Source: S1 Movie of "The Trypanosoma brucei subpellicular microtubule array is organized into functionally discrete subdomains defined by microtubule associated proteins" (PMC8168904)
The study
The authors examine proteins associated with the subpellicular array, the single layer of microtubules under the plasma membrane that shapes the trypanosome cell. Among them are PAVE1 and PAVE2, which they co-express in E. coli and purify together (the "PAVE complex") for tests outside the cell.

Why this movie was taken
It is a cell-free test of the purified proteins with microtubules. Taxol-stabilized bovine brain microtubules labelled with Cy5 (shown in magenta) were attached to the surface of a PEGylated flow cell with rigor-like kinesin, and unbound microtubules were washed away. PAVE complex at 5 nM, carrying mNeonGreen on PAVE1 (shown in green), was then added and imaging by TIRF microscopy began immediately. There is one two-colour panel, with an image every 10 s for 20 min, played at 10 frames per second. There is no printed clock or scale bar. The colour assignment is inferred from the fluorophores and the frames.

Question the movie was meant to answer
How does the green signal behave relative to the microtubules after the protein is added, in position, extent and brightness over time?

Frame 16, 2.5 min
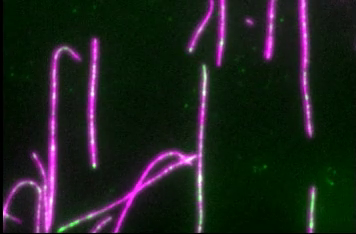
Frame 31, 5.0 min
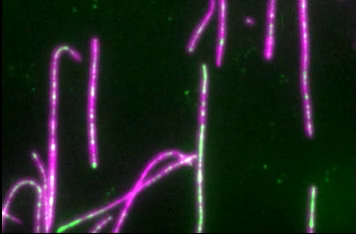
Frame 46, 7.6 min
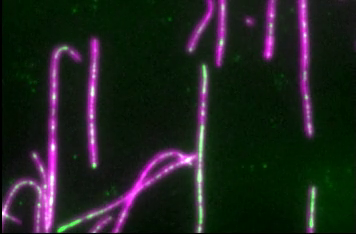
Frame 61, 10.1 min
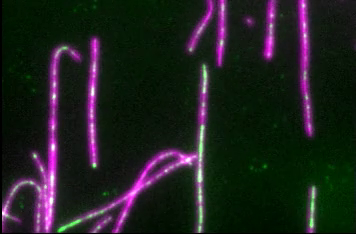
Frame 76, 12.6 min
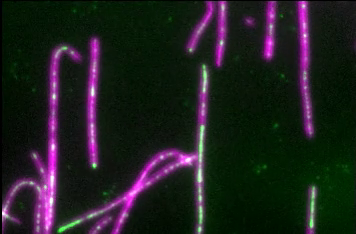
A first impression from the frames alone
PAVE1 loading divides one microtubule into rich, poor and rich segments, possibly at joins in the polymer. Seen: the free-end patch and the stretch above the junction become PAVE1-rich, while the interval between them carries only a few spots. The coat edge is visible by about 1.7 min and stays fixed to 20 min. At 0.0 min Cy5 is already weaker on the coated side of the edge, and the free end also looks paler and thinner than the middle. The step in PAVE1 persists under near-uniform saturated Cy5 at 16.3-16.8 min. Known: taxol microtubules can anneal end to end, vary in protofilament number and carry lattice defects. Inference: the complex may be reading a mosaic polymer (annealed pieces, a protofilament-number change, or a second microtubule overlapping only the middle) rather than nucleating at random. The notes treat mainly one edge; the possibility that both limits coincide with polymer transitions deserves testing.

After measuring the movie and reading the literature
Parasite protein coats fixed stretches of a microtubule
A trypanosome protein complex coats two stretches of one microtubule and mostly skips the 3-4 micrometres between them, with limits that stay put for 20 minutes, but the microtubule's own label shows no clear join or overlap at those limits, and the paper already plots this same patch and gap.

What cannot be tested comes first. Whether the microtubule changes structure at the coat limits needs label-free mass, electron microscopy or washout and rebinding, none of which these movies contain.

What is seen: on one microtubule the trypanosome PAVE complex loads a free-end stretch and a stretch above the junction, and largely skips the interval between. Green on the coated sides is about 2.6-2.9 times the adjoining gap in frame 1 and 6 to 11 times by frame 120. Both limits stay within about half a pixel (SD, frames 11-90), apart from a brief softening of the upper one near frame 16. They survive the Cy5 flare, so they are not colour mixing.

Patches behave this way on the other microtubules measured. In the main movie 23 of 23 limits kept their direction to the end and 19 of 23 stayed within 2 pixels. In the pre-seeded movie the figures were 29 of 29 and 21 of 29. The pattern is not complete at once: only 17 of 23 limits had the right direction in the first three frames.

The first reader proposed that the limits coincide with joins or an overlap, betrayed by Cy5. The gap is indeed 15-17% brighter than its two neighbours, but a coated stretch farther down is as bright. At the limits the Cy5 steps are about 11% or less and point in opposite senses relative to green; ordinary positions vary as much. An overlap should nearly double Cy5, as the genuine junction does; it does not.

Over 52 limits on 15 microtubule traces in two movies, Cy5 steps were no larger than at shifted positions (p=0.85) and had no consistent direction (p=0.34). The test would find a consistent 8% deficit in the main movie, but mixed-direction steps only from about 30%. Large label steps are therefore excluded as a rule. A one-protofilament change or equally labelled joins are not. Two microtubules (E and G) do show more green where Cy5 is dimmer, and one (A) shows the reverse.

The source paper already has the observation. Figure 6C boxes this microtubule and plots its patch, its gap and the rise beyond. The text says patches do not grow, become brighter, persist, and may reflect a specific lattice structure. Tau forms similar patches on taxol microtubules. Annealing during storage is plausible but unproven here.

Conclusion: a real pattern, already published, with an added interpretation that the Cy5 label does not support and cannot fully exclude. What sets the patches, a lattice feature or early seeding, stays open.

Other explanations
(a) Second microtubule overlapping only the middle: predicts about 2x Cy5 in the gap; seen 1.15-1.17x and no gap-side rise at the upper limit, while the real junction gives a clear bump. About 3%.
(b) Annealed pieces or a lattice-conformation change with equal label: not testable here, since Cy5 need not change. For: tubulin stored at room temperature up to 2 days; stored taxol microtubules anneal. No direct evidence. About 15%.
(c) Protofilament-number change: 13/14 is about 8%. A consistent label deficit of that size on coated sides is unlikely in S1, but mixed-sign or single-site changes are below detection. The 15% brighter gap is compatible, the equally bright coated stretch is not explained by it. About 10%, overlapping (b).
(d) Early cooperative seeding, as for tau: growth from a seed was not seen after frame 1 on this microtubule, but earlier seeding is possible. About 25-30%; not separable from an unmarked lattice feature.
(e) Display, bleed-through or compression: limits persist under the saturated Cy5 flare (frame 99), and Cy5 on the lower coat hardly changes (1119 to 1102) while green rises 213 to 965. Rejected for the limits. It may explain the one-frame jump of the lower coat at frames 16-17 (81 to 110), left uninterpreted.
(f) Local height: should affect both channels; Cy5 and its width are nearly level across the limits. About 5%.

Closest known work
Nearest: PMC8168904 (source; opened): same microtubule, same static patches, same general lattice-structure hypothesis. Left as new here: only a negative check that Cy5 steps do not mark patch limits, and the untested idea of joins.
PMC9589210 (opened): tau static patches on Taxol but not GMPCPP microtubules; same patchiness, different protein.
PMC13619133 (opened): tau envelopes with sharp boundaries on taxol lattices; same look, attributed to cooperativity and lattice spacing.
PMC9998277 (opened): CAMSAP3 D2 prefers expanded lattice; no segments in the parts read.
PMC8713758 (opened): drug-induced protofilament switches and lattice defects; no PAVE.
PMC4999061 (opened): end-to-end annealing of stored two-colour taxol microtubules.
PMC10505170 (opened): segmented-isotype taxol microtubules with different lattice behaviour.
PMC5576077 (opened): lattice heterogeneity with preparation and storage.

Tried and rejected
Local Cy5-green correlation on 17 traces: mixed. E (-0.62), G (-0.41), f (-0.63) and g (-0.44) have more green where Cy5 is dimmer, of which E and G pass their own shift null (0.02, 0.03); A (+0.52) and h (+0.57) have the opposite at least as strongly. With 17 traces tested this is not a consistent rule, but it is the evidence nearest to the first reader's idea. Two thirds of S2 limits (0.66) have lower Cy5 on the rich side, against 0.52 in S1; the signed means are not significant (p=0.46, 0.33). Between microtubules: Spearman -0.38 (n=9, p=0.31) in S1, -0.02 (n=8, p=0.96) in S2, confounded by uneven illumination. Trace e in S2 crosses other filaments and gave false 30-fold steps; only its lower part was used later. First kinetics script failed, redone in a check. Edge-spreading of the lower coat: not seen. Persistence of all limits and power for mixed-sign steps: run in a check, which weakened my earlier statement about what the Cy5 test excludes.

